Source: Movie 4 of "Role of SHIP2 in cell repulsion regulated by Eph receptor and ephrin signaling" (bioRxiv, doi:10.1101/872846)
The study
The authors mix two human HEK293 cell lines, one stably overexpressing the receptor EphB2 and the other its membrane-bound partner ephrinB1, and film them in culture. They test what the phosphoinositide phosphatase SHIP2 does in cell responses to this signalling, by siRNA knockdown in one or both lines.

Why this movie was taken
It is the control, with no SHIP2 knockdown in either line, for comparison with knockdown movies. It is a low power view of a high-density mixed culture at a late stage of the assay. EphB2 cells are green and ephrinB1 cells magenta (red recoloured). The colours are cell tracker dyes that fill the cells and show only which line a cell belongs to; they do not report signalling. Single panel, 50 frames. The methods give 3 min between images for filming cell responses, but do not state this separately for this movie; no clock or scale bar is visible.

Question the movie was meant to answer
How do cells of each line move and change shape, and what do they do when they meet cells of the other line or of their own?

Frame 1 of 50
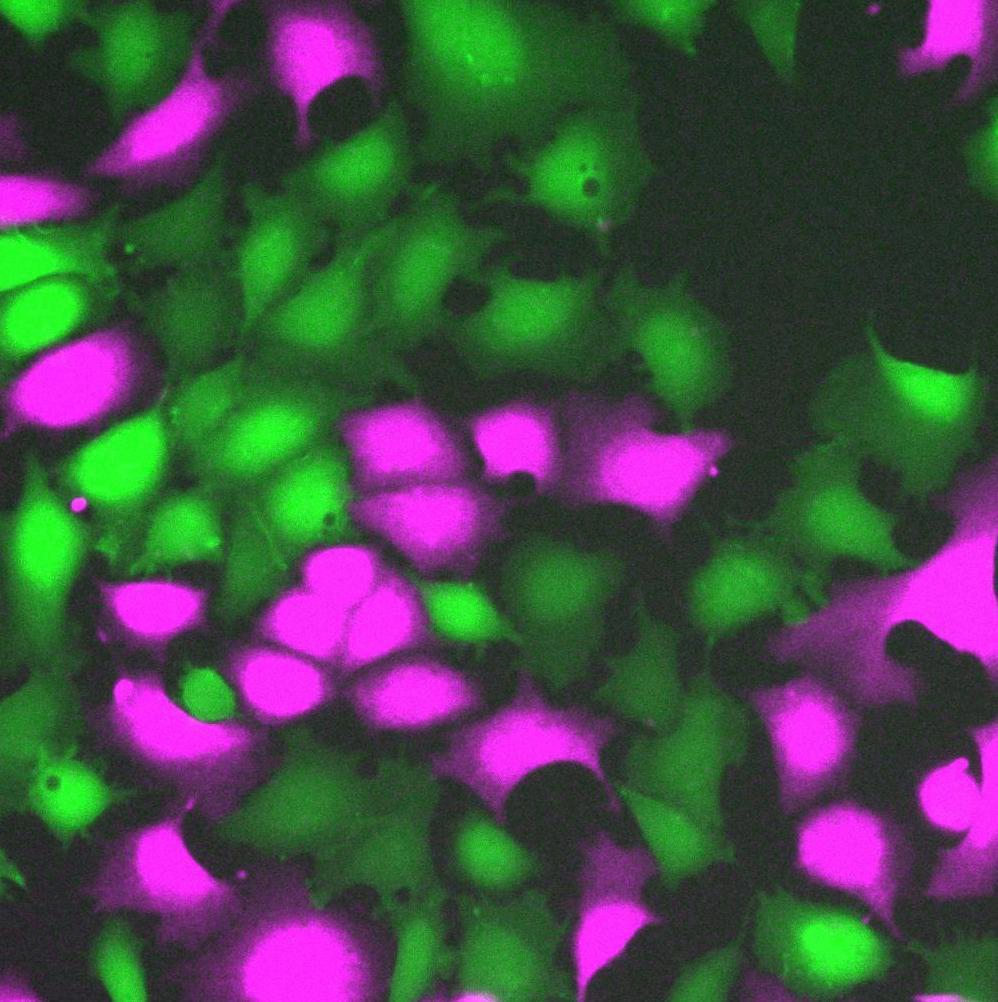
The system is a contact-dependent signalling circuit split between two human cell lines. EphB2 is a receptor tyrosine kinase and ephrinB1 is anchored in the partner's membrane, so signalling requires the two cells to touch. In other work, binding clusters both proteins and signals into both cells: EphB2 cells remodel actin, often retracting and moving away, and repeated repulsion, along with differences in adhesion and cortical tension, sorts the lines apart. SHIP2 converts PIP3 to PI(3,4)P2, lipids that help control protrusion and receptor uptake. Here both lines keep SHIP2, so this is the baseline response.

The culture is already partly sorted. EphB2 cells form a loose, spread sheet with thin, spiky margins, while ephrinB1 cells press together in a compact cluster with close like-to-like contacts and rounded bodies. Elsewhere the lines still interleave, so many heterotypic borders remain. A small, rounded EphB2 cell sits in the concave flank of an ephrinB1 cell, which may reflect contact-induced contraction, though a still frame cannot exclude rounding for division or poor health. Several ephrinB1 cells have scalloped edges against dark gaps, probably where the edge is held under tension between adhesions or has withdrawn. A large cell-free area gives nearby cells room to spread.

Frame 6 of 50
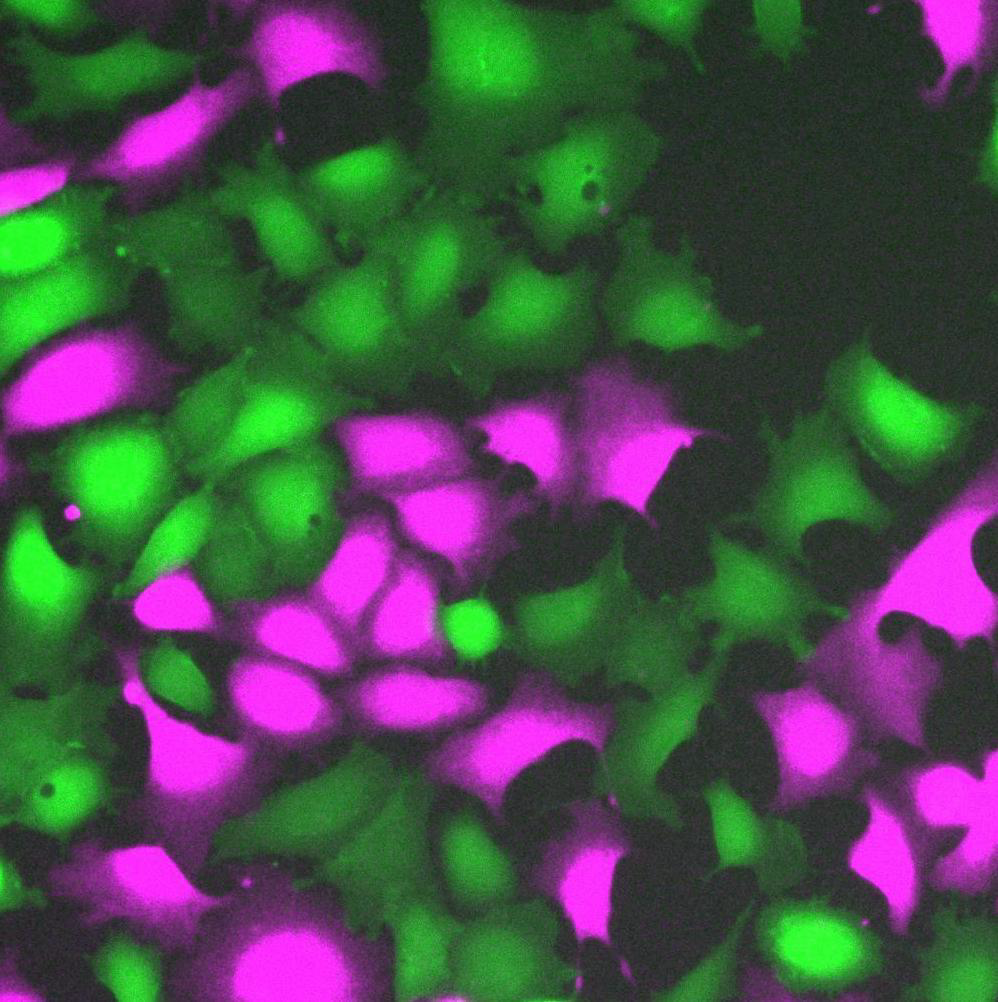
Cells of both lines are withdrawing edges in some places while spreading in others, so the culture is still rearranging. Away from the compact cluster, an EphB2 cell and an ephrinB1 cell that touch at first part by frame 4. The EphB2 cell narrows and shifts away, leaving a gap about a cell width across, then puts out a thin lamella on its far side. Contact, withdrawal and repolarisation away from the partner is the order that bidirectional repulsion would give, though slipped adhesions could do the same. Across the gap ahead of that lamella, a second ephrinB1 cell caves in on one flank and ends as a crescent. No triggering contact is visible on that flank, so actomyosin contraction may simply have pulled in membrane between adhesions.

An EphB2 cell touching the compact ephrinB1 cluster draws in its tail and becomes a sphere, consistent with forward EphB2 signalling or mitotic rounding. The rounded EphB2 cell noted earlier instead elongates and flattens as a gap opens around it, making mitosis or poor health less likely there. Within the cluster, the tight ephrinB1 trio loosens and elongates yet stays together, suggesting like-to-like adhesion persists while the cells change shape.

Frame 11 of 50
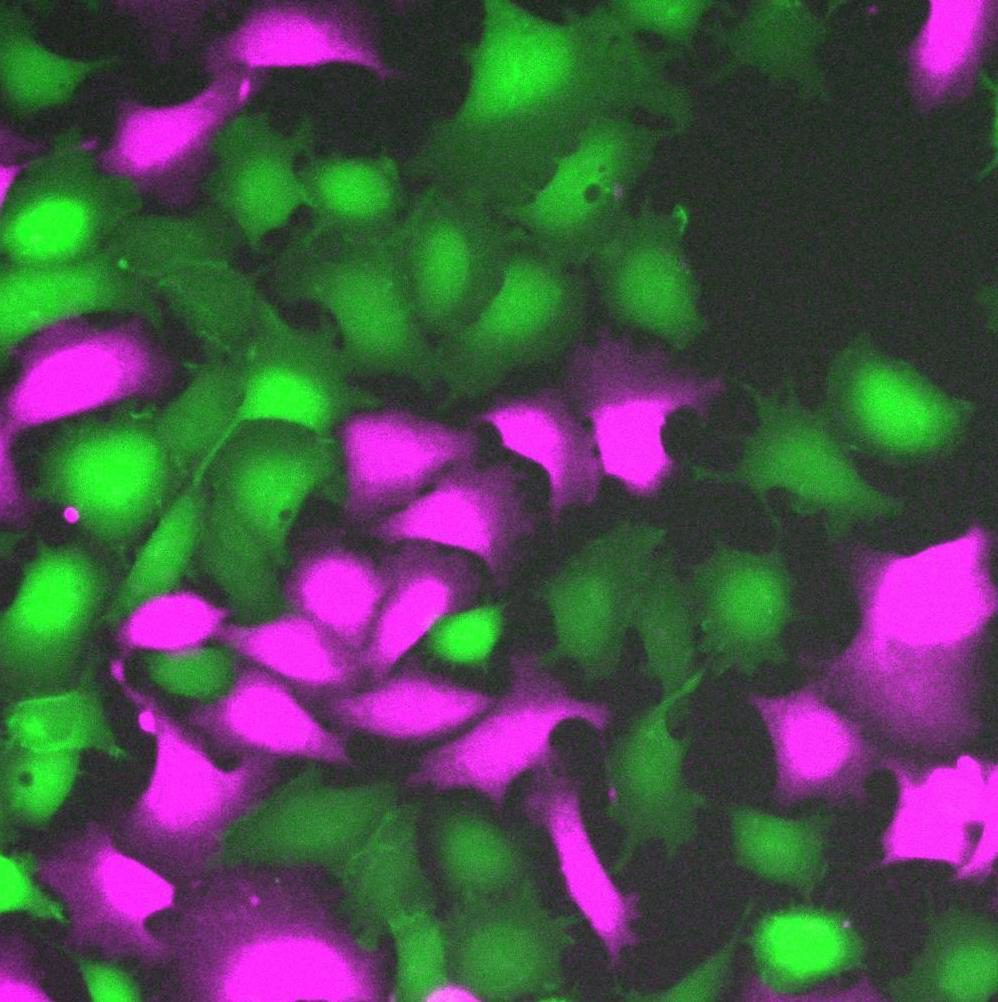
The EphB2 sphere beside the ephrinB1 cluster recovers. It stays round at first, then puts out a pointed edge and settles as a wedge against the ephrinB1 cells. It spreads again as one cell, with no daughters, which makes the mitotic rounding considered earlier unlikely. Its contraction was reversible and ended without separating it from the cluster, so contact does not always drive an EphB2 cell away. The enclosed EphB2 cell likewise turns and presses against an ephrinB1 neighbour, still hemmed in.

EphrinB1 cells also reshape strongly. The one that had parted from an EphB2 cell narrows into a spindle, with a ruffled end reaching toward the cluster and a spiky opposite end. Its body moves little once stretched, so opposing protrusions probably lengthen it rather than carry it away. Nearby, the crescent-shaped ephrinB1 cell joins another of its line and both pack into one clump, supporting like-to-like cohesion. At the cell-free area, an EphB2 cell withdraws its pointed tail, so open space alone does not ensure advance.

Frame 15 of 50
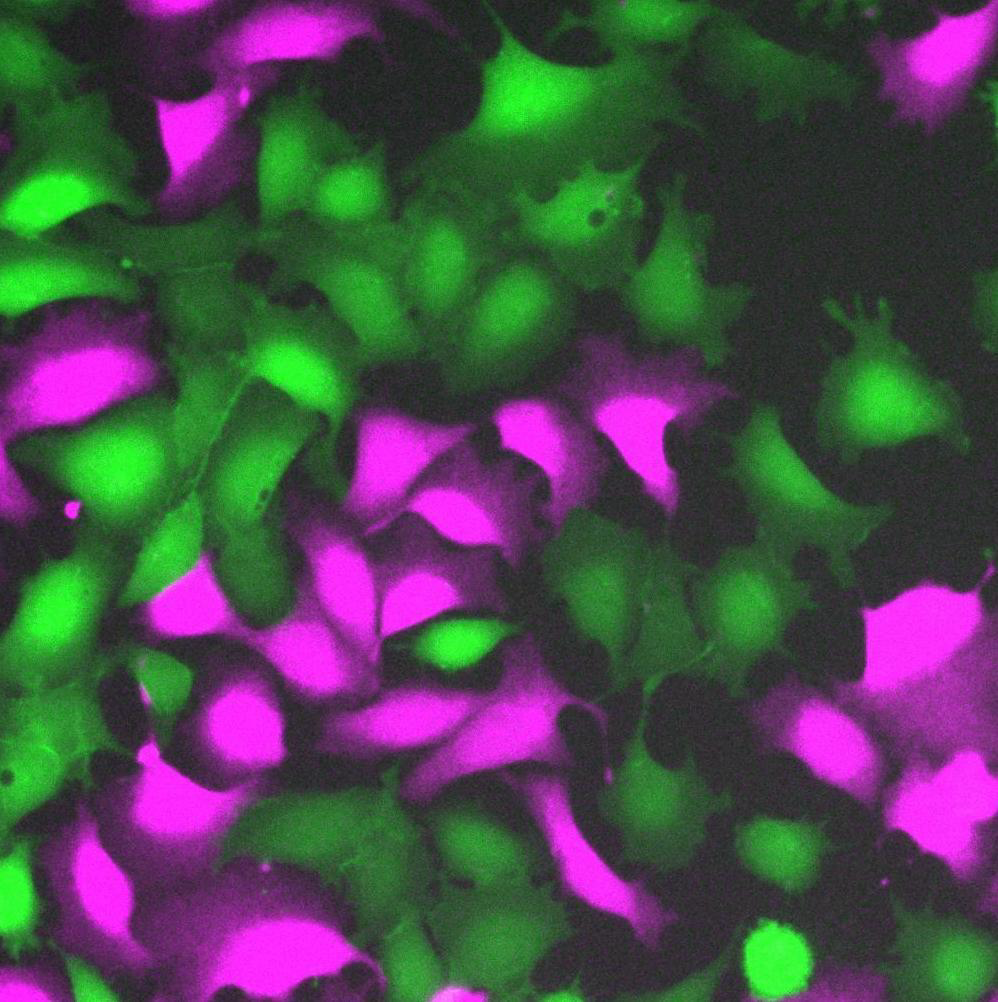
A heterotypic contact comes apart as cells of both lines withdraw. The enclosed EphB2 cell shrinks to a small wedge, while the ephrinB1 cell it was pressed against pulls in its tail and the one on its other side draws in its pointed end and rounds, so gaps open around it. Mutual withdrawal is what bidirectional signalling could produce, though a tension release could do the same. The ephrinB1 cells' retreat leaves a thin membrane strand that beads and breaks up along the EphB2 cell, probably a tether thinned by tension. Contact is not uniformly repulsive: the retreating ephrinB1 cell now shares a taut, straight border with another EphB2 cell.

The recovered EphB2 cell beside the cluster rounds briefly, then stretches into a spindle. Another, distant EphB2 cell contracts into a sphere, possibly for mitosis. At the open area, EphB2 cells put out spiky lobes and finger-like protrusions, so their protrusive machinery stays active.

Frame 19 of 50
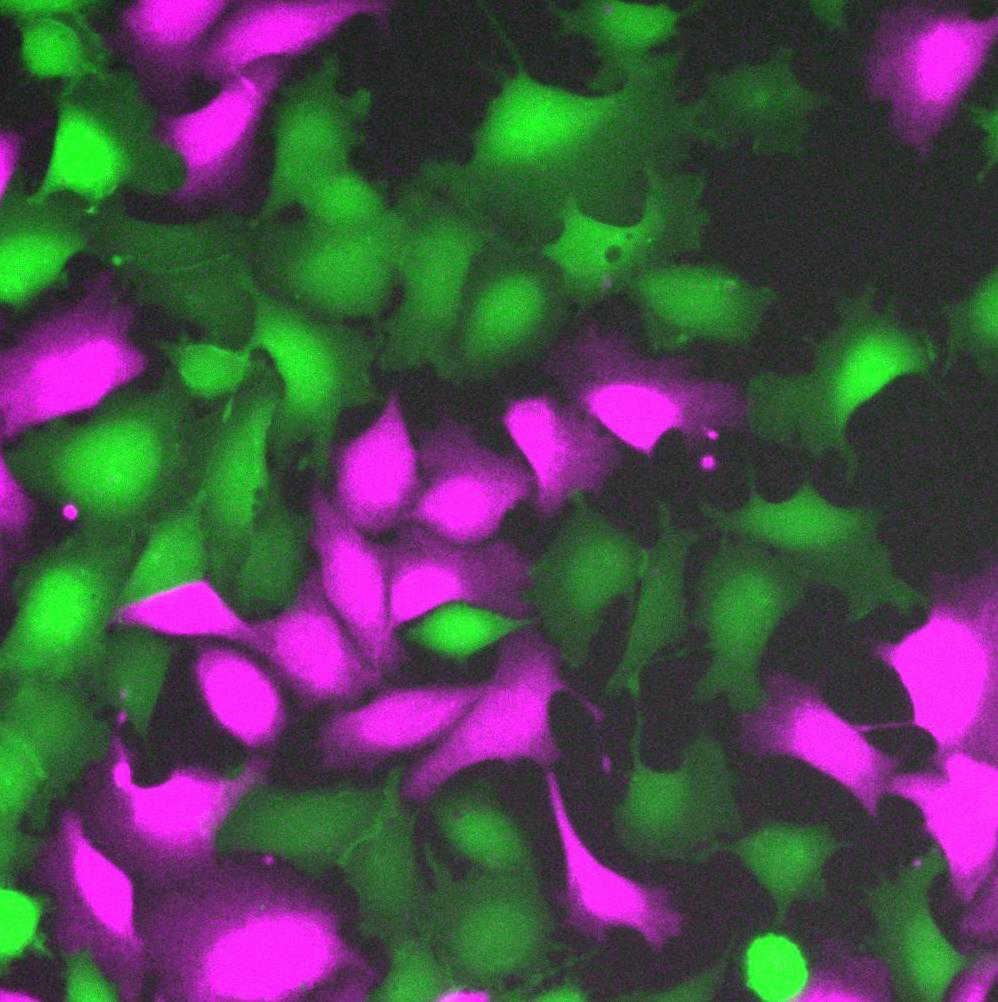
Edge withdrawal also happens within each line, so it is not specific to EphB2–ephrinB1 contacts. Two ephrinB1 cells beside the open area part along a broad junction. The larger one's flank steadily curves inward, and by now a single taut strand bridges them. Actomyosin tension probably outpulled their adhesion, leaving a membrane tether; this qualifies the like-to-like cohesion stressed earlier. EphB2 neighbours likewise narrow and open gaps while still joined by thin processes.

Retraction also appears coupled to repolarisation. One EphB2 cell collapses its upper flank, leaving thin fibres, and extends a lamella that reaches the edge of the larger ephrinB1 cell. Another caves in on its open side and spreads toward an ephrinB1 cell, which has drawn in its own tail. If these meetings trigger repulsion, it should follow shortly.

The EphB2 sphere remains round without dividing, so mitosis is unresolved. The straight heterotypic border persists as its ephrinB1 cell flattens against it, so repulsion is still not universal.

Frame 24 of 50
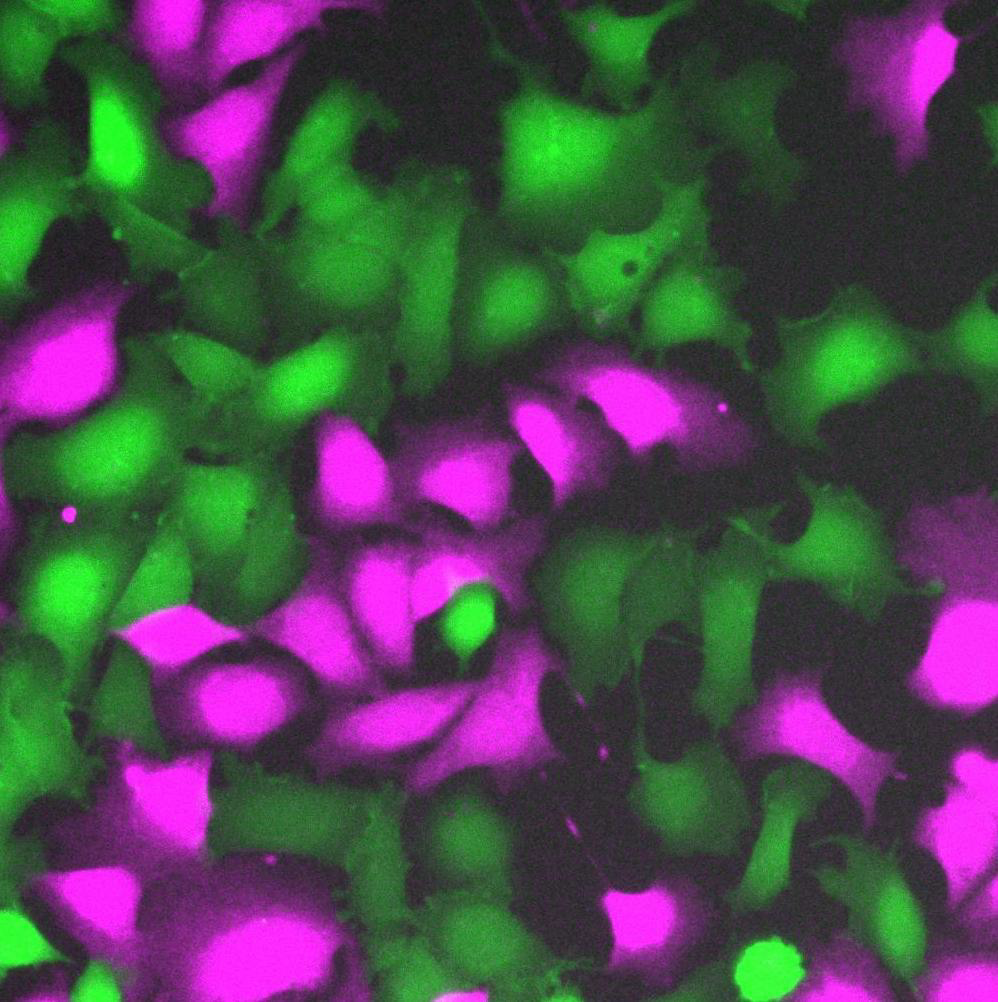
Contraction and respreading keep alternating, and the EphB2 cell beside the ephrinB1 cluster contracts again. It shortens from a spindle to a compact body, opening gaps below it while staying pressed against, probably overlapping, an ephrinB1 neighbour. Forward signalling could drive these repeated contractions, but the surrounding cells may leave it little room to escape.

EphrinB1 cells are also detaching and repolarising. One pulls in its long tail, leaving a beaded strand as its body compacts, probably because rear contraction beat the last adhesions. At the open area, the tether between the two ephrinB1 cells breaks, and the larger one then sends a broad lamella toward the EphB2 cell it had met. That EphB2 cell draws in part of its lamella, leaving thin fibres: limited withdrawal, but no clear flight. The other EphB2 cell approaching an ephrinB1 cell instead links with a neighbour of its own line.

Beside the small EphB2 wedge, an ephrinB1 cell respreads into the gap, so its withdrawal was temporary. The straight heterotypic border persists, and the EphB2 sphere remains undivided.

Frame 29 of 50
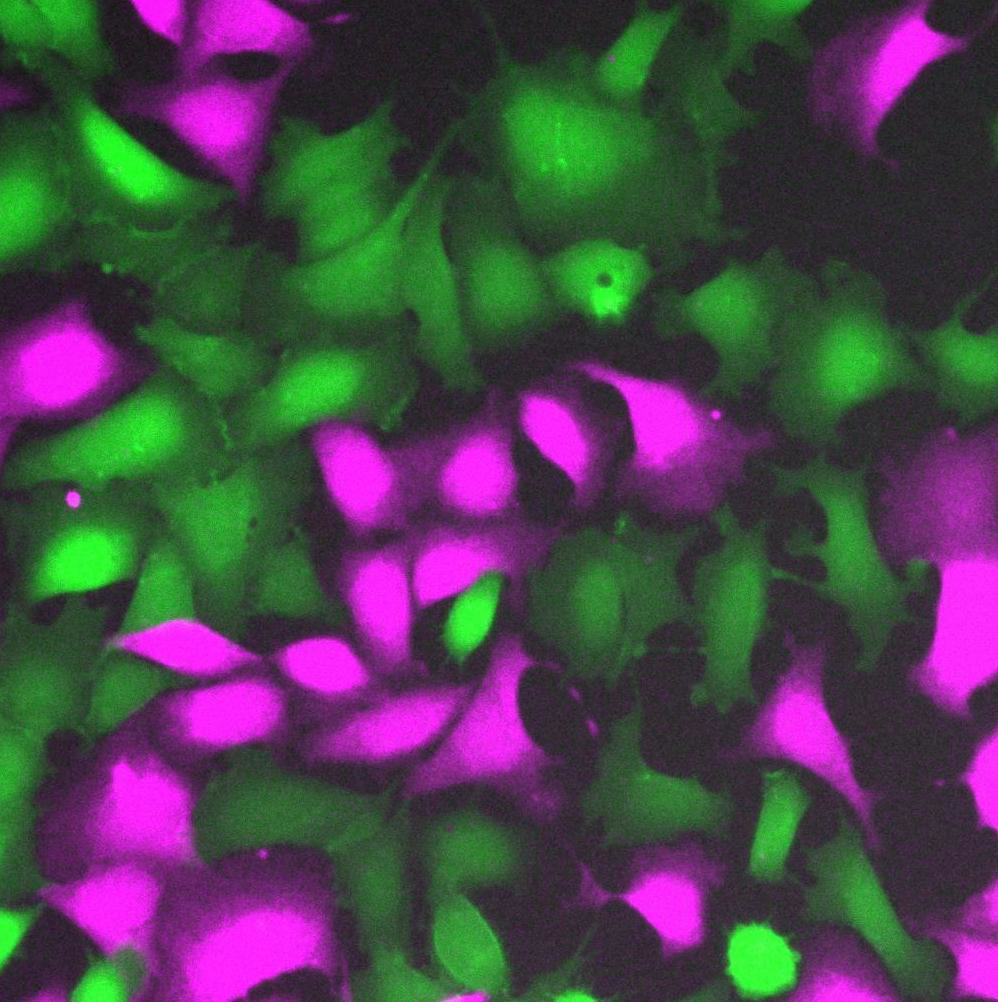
Withdrawal again spreads across a heterotypic contact, this time in a visible order. An EphB2 cell alongside the ephrinB1 cluster draws in its long body first, shrinking to a small wedge. The ephrinB1 cell facing it holds its shape a little longer, then abruptly shortens into an oval, widening the gap. This fits bidirectional signalling, although losing a neighbour's support could also release a cell under tension.

Below, a small EphB2 cell pinned between ephrinB1 cells rounds and partly respreads, while the ephrinB1 cells beneath it extend lamellae and close the gap between them. Such rejoining probably helps ephrinB1 clusters consolidate. Yet two other ephrinB1 cells part along a curved gap, so cohesion remains local and reversible.

Contraction is not confined to heterotypic borders: a spiky EphB2 cell with a dye-excluding vacuole collapses among its own line. The once-straight heterotypic border bends but holds, and the EphB2 sphere remains undivided.

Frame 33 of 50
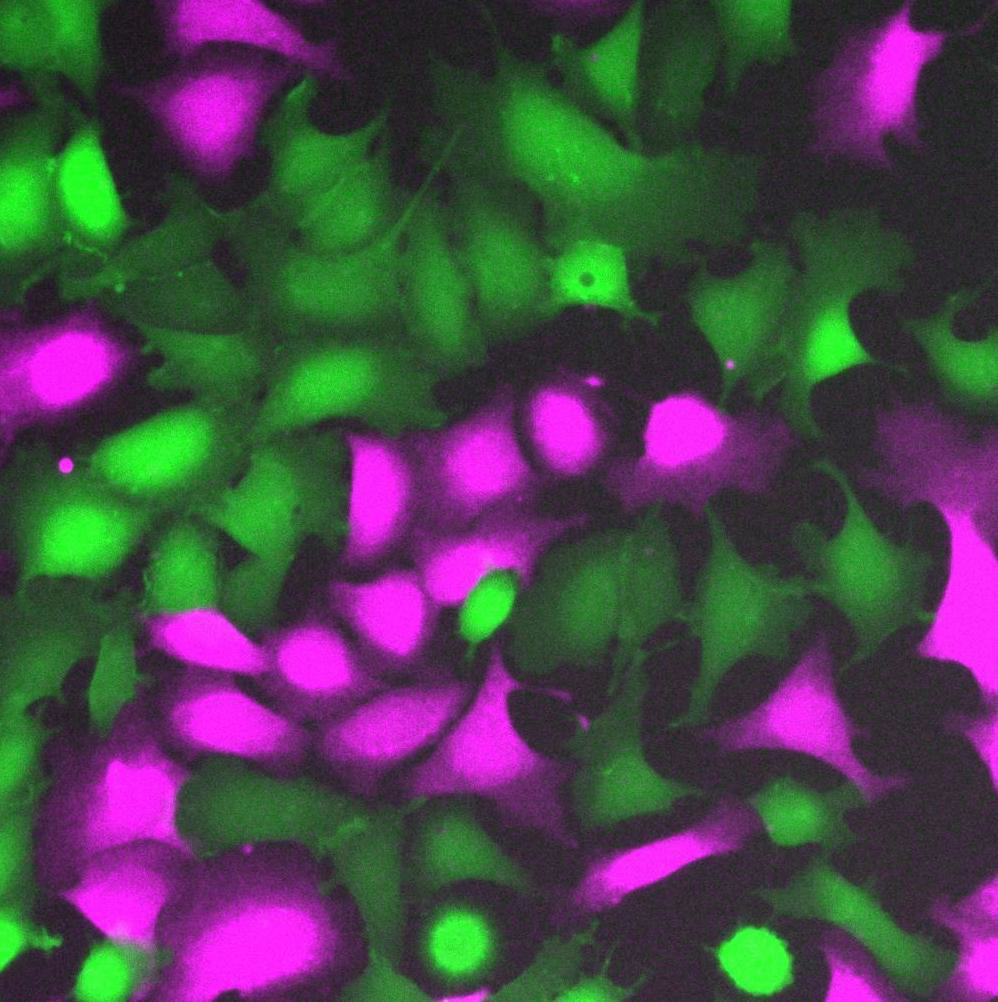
EphB2 cells are now withdrawing beside ephrinB1 cells at several borders. Near one lone ephrinB1 cell, an EphB2 neighbour gradually reels in its tail. Another EphB2 cell, close to a different ephrinB1 cell, abruptly shortens into an oval, leaving fibres still anchored beside it. Forward signalling could drive both contractions, but the fibres show only that contraction outpaced release of adhesions.

Along the cluster's upper side, an ephrinB1 cell pulls in its long point and rounds while keeping a broad lamella on the other side. This helps clear a gap facing the EphB2 sheet, as sorting would. Yet the ephrinB1 cell at the cluster's opposite end forms a straight border with EphB2 lamella, and another ephrinB1 cell stretches into a spindle toward an EphB2 cell, so repulsion is still selective.

The vacuolated EphB2 cell rounds, then begins respreading, making its collapse reversible. A second EphB2 cell becomes a smooth sphere, possibly for mitosis; neither sphere has divided.

